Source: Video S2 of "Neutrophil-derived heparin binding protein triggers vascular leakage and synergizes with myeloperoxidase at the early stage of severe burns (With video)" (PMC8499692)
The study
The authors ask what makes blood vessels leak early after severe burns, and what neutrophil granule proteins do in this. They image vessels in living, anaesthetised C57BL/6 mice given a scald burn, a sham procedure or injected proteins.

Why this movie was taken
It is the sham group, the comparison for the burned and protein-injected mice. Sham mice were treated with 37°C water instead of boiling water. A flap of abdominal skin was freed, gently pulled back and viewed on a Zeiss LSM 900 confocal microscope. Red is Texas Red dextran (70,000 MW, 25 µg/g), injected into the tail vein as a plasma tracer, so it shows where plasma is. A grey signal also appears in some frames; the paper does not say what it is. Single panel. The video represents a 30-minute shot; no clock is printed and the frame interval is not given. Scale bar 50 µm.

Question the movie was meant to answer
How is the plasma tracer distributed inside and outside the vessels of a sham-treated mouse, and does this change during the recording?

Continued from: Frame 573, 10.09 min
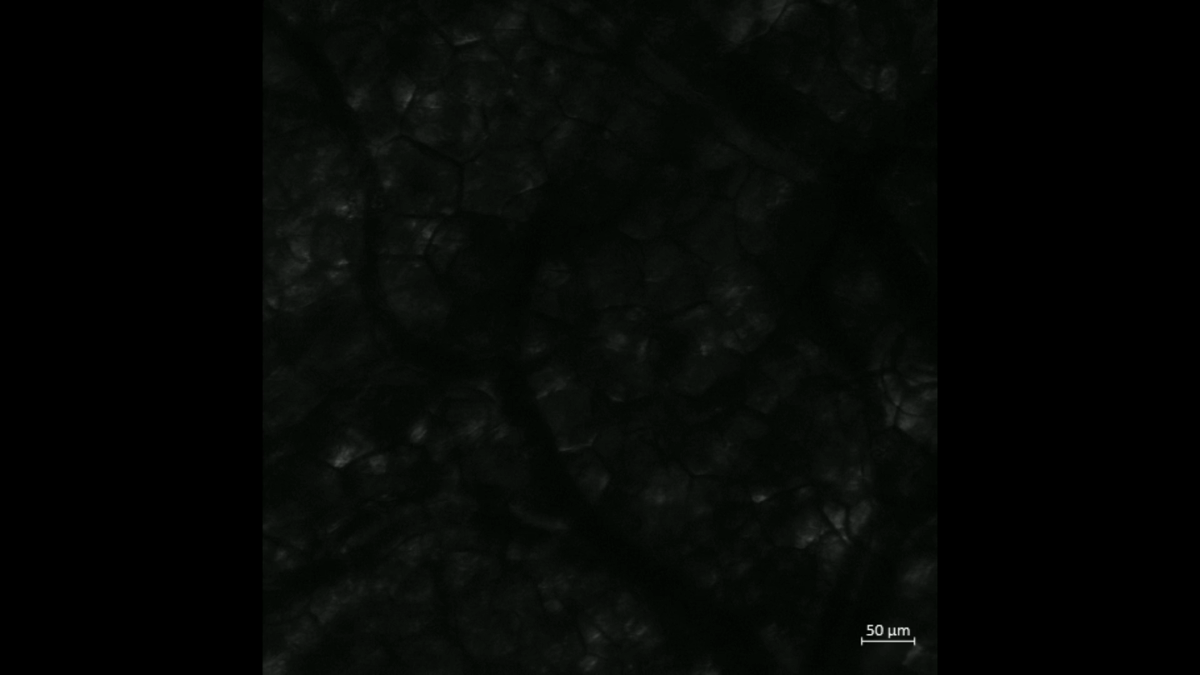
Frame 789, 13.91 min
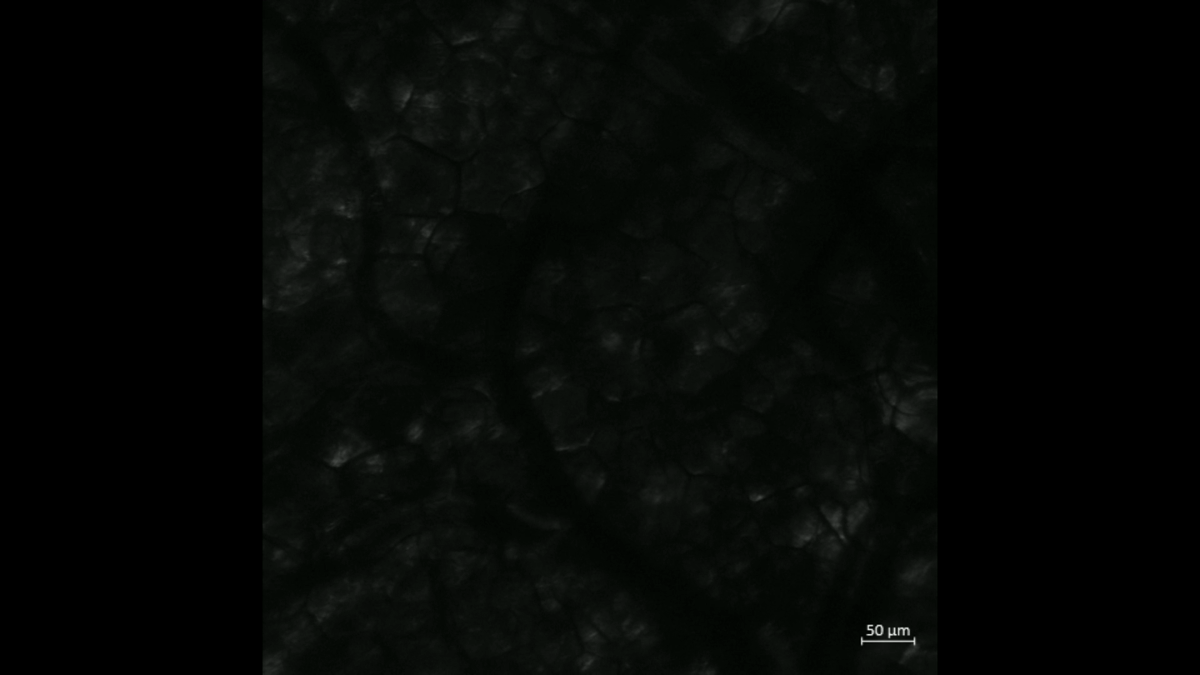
The fat around the vessels is keeping its structure, with no visible swelling: from 10.09 to 13.91 min the probable adipocytes hold their outlines, and the seams between them do not widen. The Y trunk and its arms keep roughly the same width, so there is no obvious dilation or constriction. Marked oedema would be expected to push these cells apart, but small protein leaks would not, and without Texas Red dextran this is only weak evidence about the barrier. Blood cells cannot be resolved inside the dark bands, so flow is also untested.

The seams beside the trunk's left arm stay equally distinct throughout, while the tissue jerks sideways by up to about 9 µm and returns, probably with breathing or shifts of the loose flap. These jerks repeat, almost image for image, those of the vessels in the first part of the tracer section. The grey frames therefore very probably show the same moments again in a second channel, and cannot be read as later physiology.

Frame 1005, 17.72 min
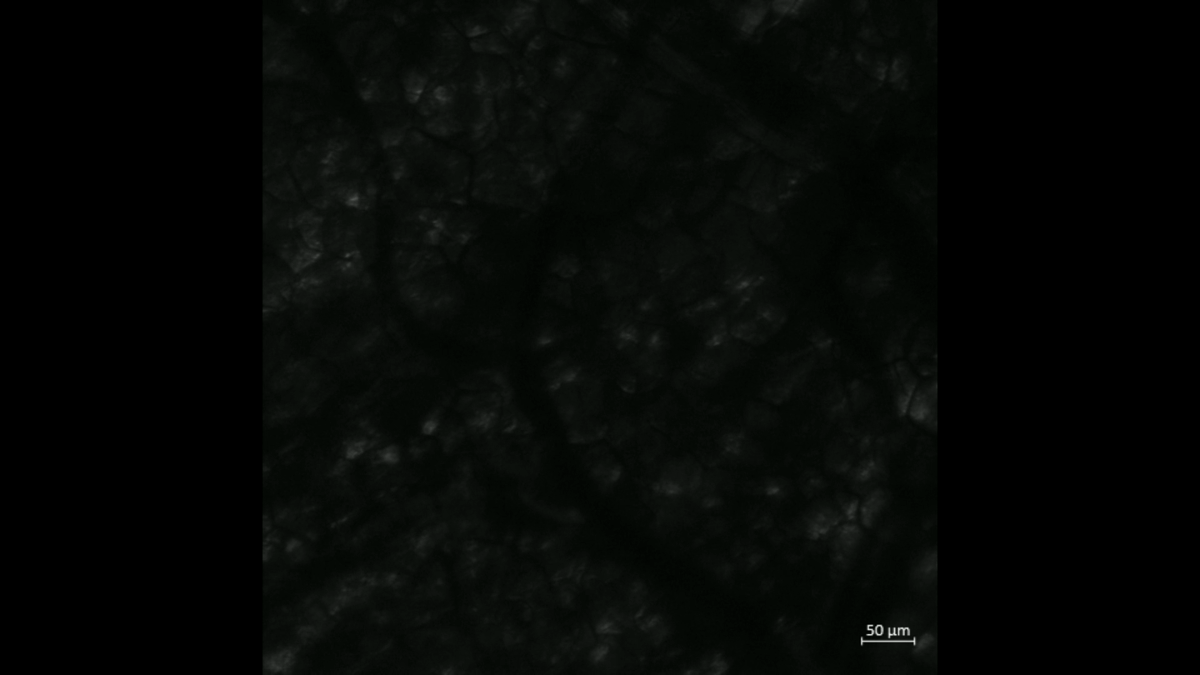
The fat and its vessels show no lasting structural change up to 17.72 min. The probable adipocytes on either side of the Y trunk keep roughly the same spacing as they shift, and the trunk and left arm hold their width, so there is still no marked oedema, dilation or constriction.

The tissue drifts progressively, with only brief back-steps: about 5 µm by 15 min, 7 µm by 15.8 min and 14 µm by 17.7 min. Seams in the fat pocket between the trunk's arms stay recognisable through most of this and weaken by 17.72 min, while cells elsewhere become grainier. The loose flap has probably also shifted in depth. Fluid spreading the cells apart should widen the pocket, which it does not. The drift matches that of the vessels in the corresponding part of the tracer section, so fat and vessels are carried together.

Some dark seams may hold capillaries, since in other work these run between adipocytes, so seam width is an imperfect measure of oedema. Without Texas Red dextran, plasma retention and flow remain untested here.

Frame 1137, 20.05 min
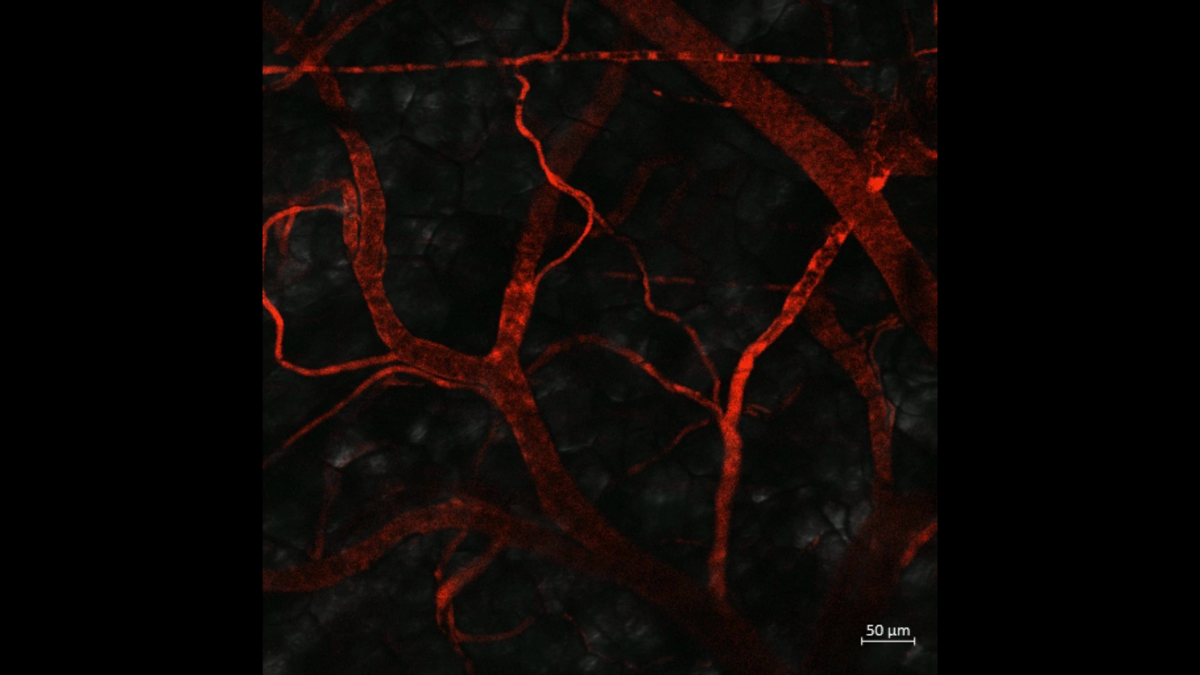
The fat keeps its outlines and seams to 19.66 min, shifting only a few micrometres more. At 20.05 min Texas Red dextran reappears over the grey signal, letting plasma and fat be compared directly. The endothelium in this view is holding plasma in: dextran fills the vessels sharply, while the visible seams between probable adipocytes, including those between the Y trunk's arms, stay dark, with none of the faint mesh that early leakage might produce.

Fat and trunk jump back by nearly 20 µm in this same step, undoing the earlier drift. The tracer image now matches the opening one, down to the dark gaps in the long straight capillary and the mottling in the trunk, and the fat lies exactly where the grey section began. One recording is therefore being shown three ways: tracer, grey, then both. The intact barrier here is the opening state seen again. Whether each pass covers ten minutes or the full 30 is not stated, so the repeat adds no independent evidence of later retention.

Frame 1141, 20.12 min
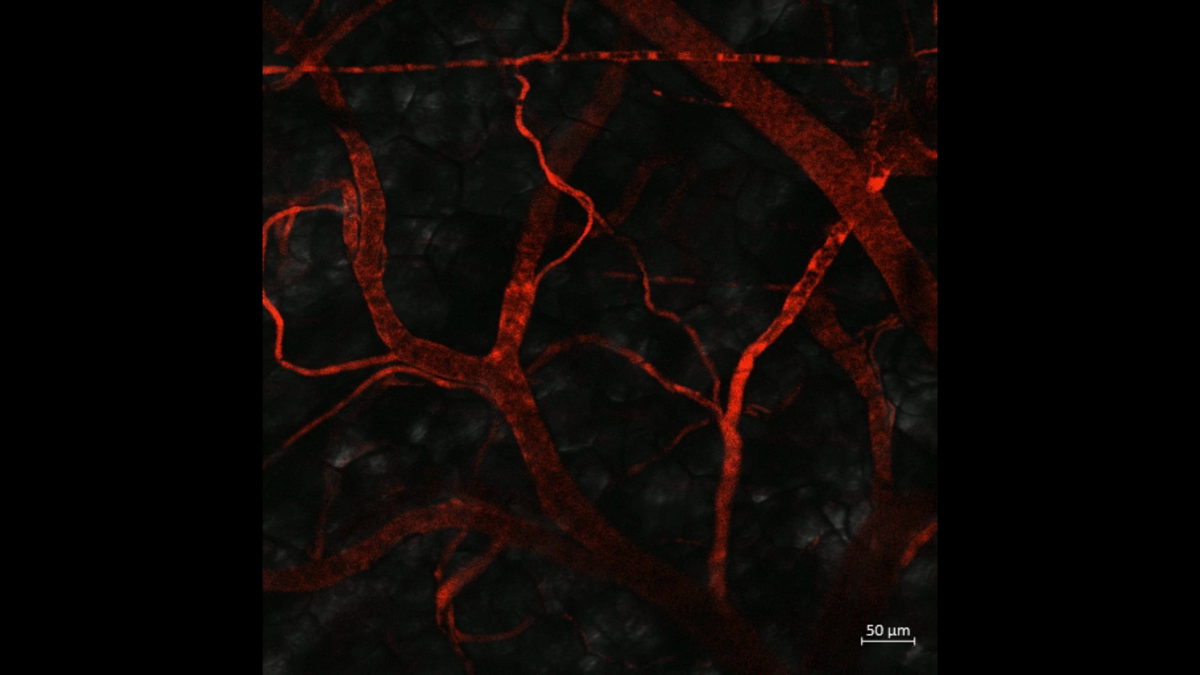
The system shows no visible change between 20.05 and 20.12 min, because the same image is being held for another step; this is not a later moment in the tissue. The dark gaps in the long straight capillary keep the same pattern, which alone would say little, since these gaps persisted between tracer images. The mottling in the Y trunk is the better test: streaming blood cells rearranged it in every new image, and here it is unchanged.

Stopped flow could also fix the cells in place, but the fine grain of the Texas Red dextran signal and the position of the fat are unchanged too, which living, moving tissue would not give. So this is not evidence of stasis.

The narrow space between the trunk and the capillary running along its lower edge is still dark, as are the seams between probable adipocytes. That matches an intact endothelial barrier but adds no independent test of it.

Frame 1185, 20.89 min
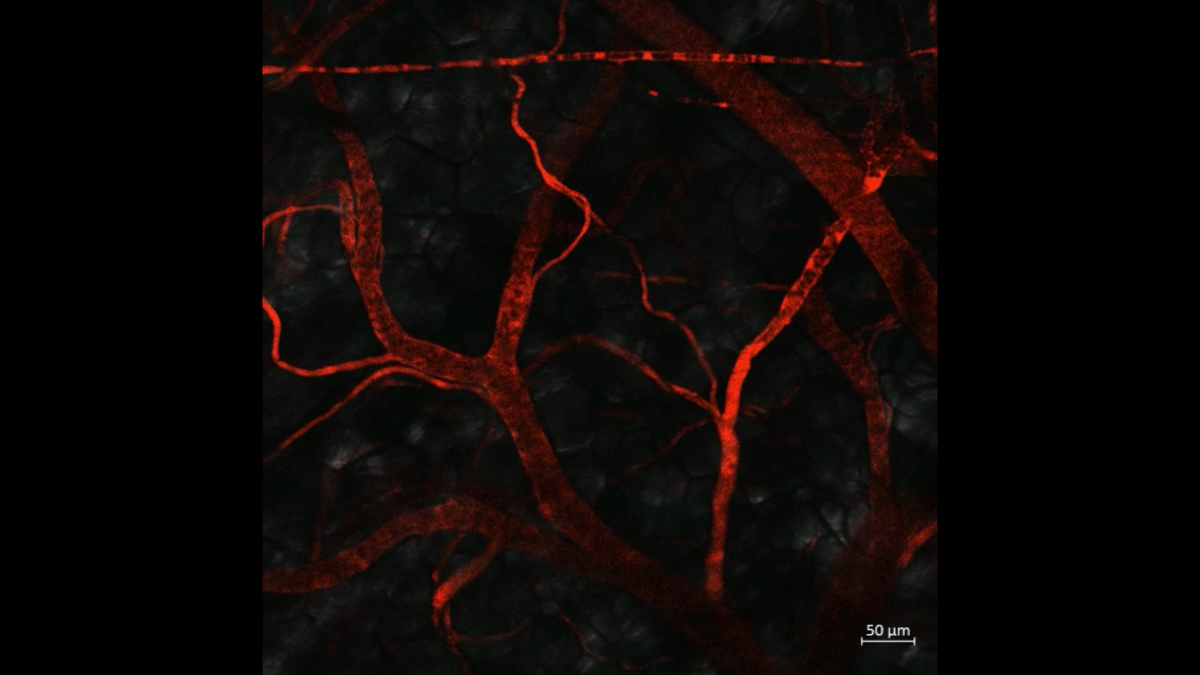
Blood is flowing through the Y trunk and its arms: their mottling rearranges at each new image to 20.89 min, as blood cells displace plasma. This supports reading the unchanged view at 20.05–20.12 min as a held image rather than stasis. Elsewhere flow is much slower. In the upper part of the bright vessel, rounded dark patches, several micrometres across and probably blood cells, stay in the same arrangement, and the gaps in the long straight capillary keep their order. Stalled red cells fit best; adherent leukocytes cannot be excluded without a label.

The endothelium keeps its plasma in, even around these stalled segments. Seams between probable adipocytes stay dark beside the trunk and around the arching capillary, with no dextran mesh forming.

The flap shifts by a few micrometres at 20.38 min, carrying fat and vessels together, while a fine side branch of the bright vessel fades and then returns; this again suggests a focal shift, not changed perfusion. By 20.89 min the thin parallel, probably muscular capillaries are clearer, as at 0.85 min, the moment this image repeats.

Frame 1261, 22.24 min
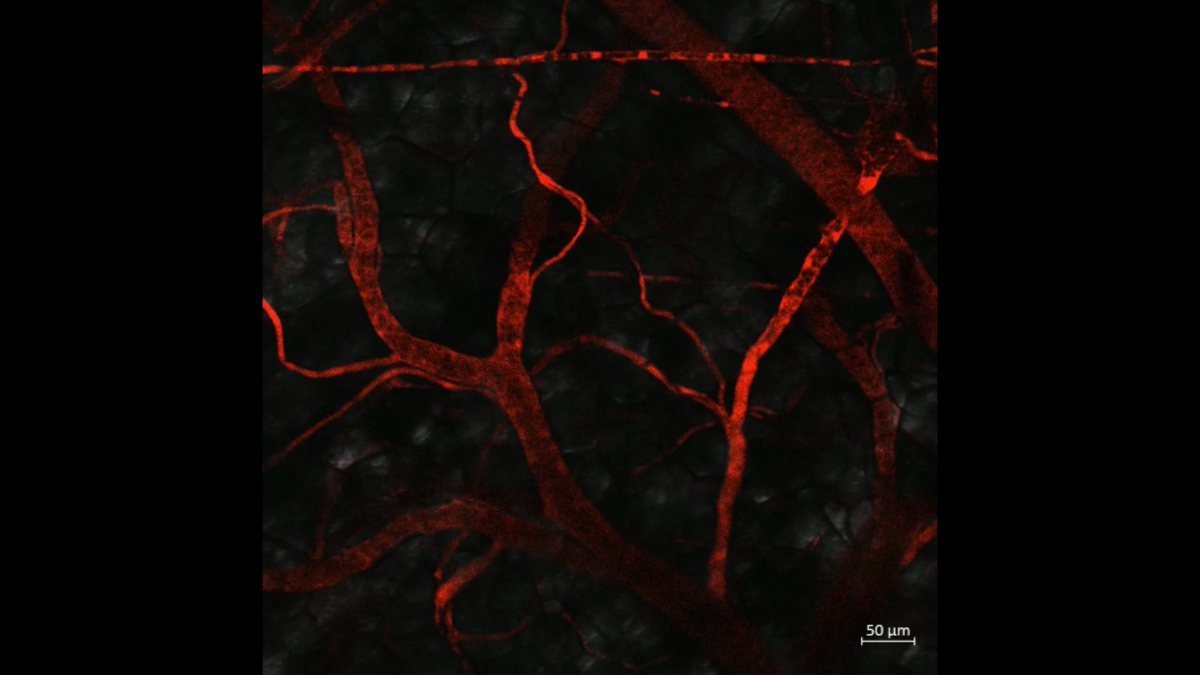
The endothelium is still keeping plasma in. At 21.12 and 21.34 min, a narrow dark cleft shows sharply where the lower vessel converges with the trunk, a confined space that leaked Texas Red dextran should fill. The cleft then blurs as both vessels dim, without haze spreading around them. Trunk mottling keeps rearranging, so blood is flowing there, while the cluster of cells in the upper bright vessel stays in place.

The arching capillary dims abruptly at 21.12 min while its slender neighbour, the trunk and the bright vessel brighten. The dip lasts a single image and recurs near 21.6 min, with a sideways jerk each time; the capillary is clearest at 22.24 min as the trunk and bright vessel fade. Tilt through focus therefore remains likelier than rerouted flow. The same sequence followed 0.85 min, because this section replays it.

Fat beside the bright vessel moves with it: both end about 10 to 13 µm to one side of their positions at 20.89 min. Fat and vessel therefore belong to the same moving layer, which supports using the dark seams there as evidence against leak.

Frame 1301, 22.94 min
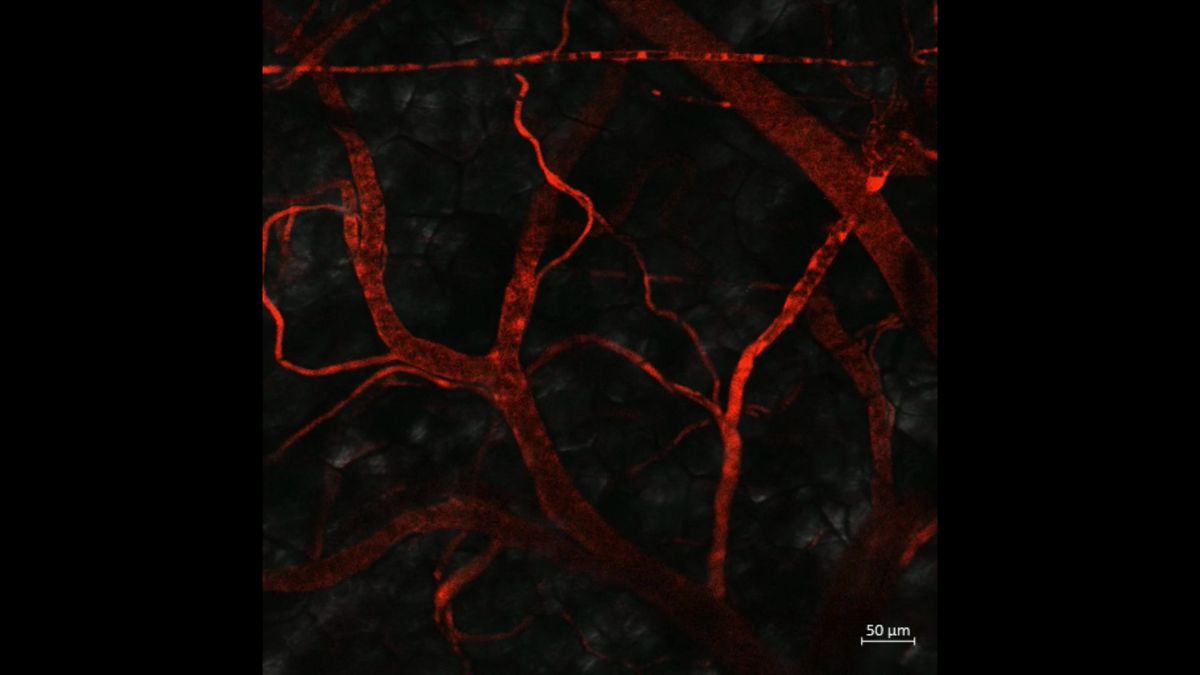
The endothelium is still keeping Texas Red dextran in the blood. The arching capillary stays traceable to the Y trunk's edge, and the angle where they meet remains dark, without a spreading fringe.

Perfusion remains patchy. The trunk's mottling changes with every image, so plasma is being displaced there. In the upper bright vessel, by contrast, the same rounded dark cells can be followed from image to image, and in the long straight capillary the same bright stretches persist in order from 22.24 to 22.94 min, moving at most a few micrometres. Stalled or very slowly creeping cells explain both better than fixed differences in width or depth, because the capillary's gaps do inch along it together.

The left arm shifts by about 6 µm, bringing the full bend of its capillary loop into view. Lower down, the bright vessel's branch point moves about 4 µm the opposite way. Breathing during the line-by-line scan could cause such shear, as could real bending of the flap.

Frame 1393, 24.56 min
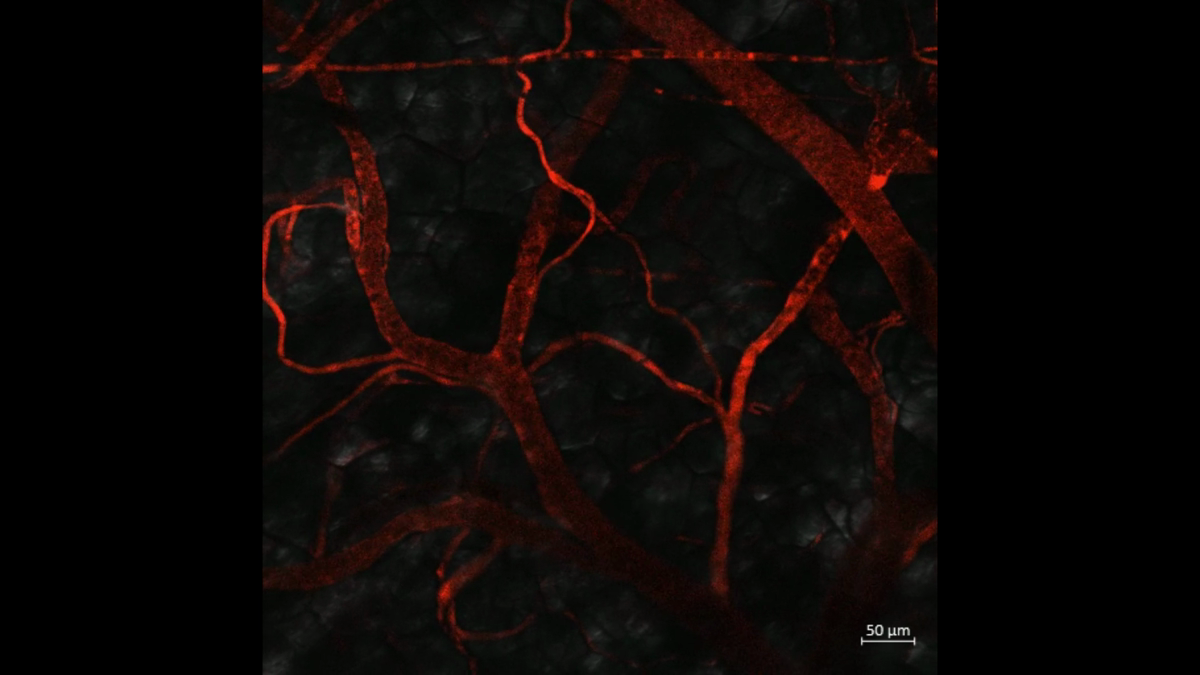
The endothelium is still holding Texas Red dextran in the blood. The cleft where the lower vessel meets the Y trunk is sharp and dark at 23.49 min, and as the trunk and bright vessel dim by 24.56 min, no tracer appears in the visible seams between the probable adipocytes. The broad diagonal vessel keeps its signal, so loss of focus explains the dimming better than clearance.

Blood in the long straight capillary is creeping, not flowing freely: its bright stretches keep their order and move only about 5 to 15 µm by 24.56 min. The cells in the upper bright vessel still hold their places as they blur. Normal capillary flow would have replaced every gap between images.

The upper end of the capillary that crosses the right arm appears to reach the straight capillary. If this is a junction rather than overlap, it could link the probable muscle bed to the trunk's right arm.

The dimming of trunk and bright vessel, with brightening of the arching capillary, repeats the step near 4.54 min, as expected if this section replays the tracer record.

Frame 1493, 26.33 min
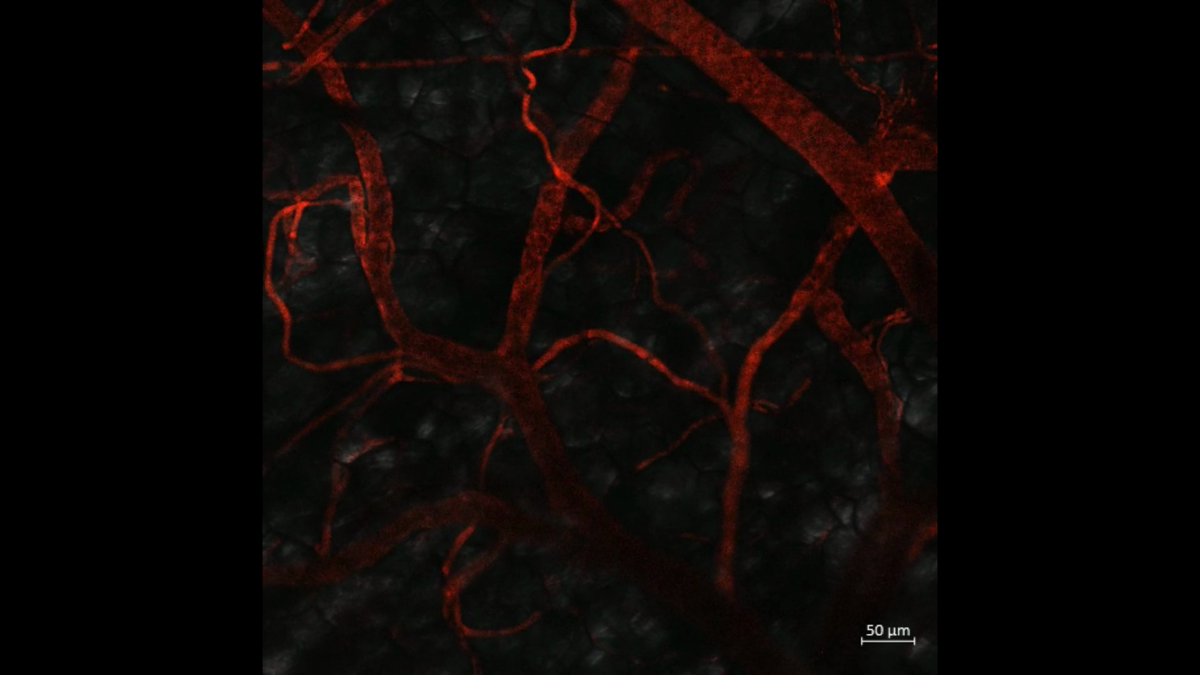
The endothelium is still keeping Texas Red dextran in the blood. Two confined spaces along the Y trunk's left arm show it best: the slit beside the small vessel on one side and the thinner gap beside a fine capillary on the other both stay dark to 26.33 min. Mottling in the small vessel and the right arm keeps rearranging as blood cells displace plasma.

The long straight capillary dims gradually, while the upper right arm and the winding vessel beside it emerge. The broad diagonal vessel keeps its signal, so the plane has probably moved deeper into the fat rather than perfusion shifting. The winding vessel now appears to reach the right arm, perhaps as a tributary, though overlap remains possible.

The fat outlines between the arms barely change as vessels enter and leave focus. The grey signal may therefore come from a thicker slice, as transmitted light would, so its dark seams need not lie at the dextran's depth. The same fading preceded 6.28 min, so this is very probably that interval replayed.

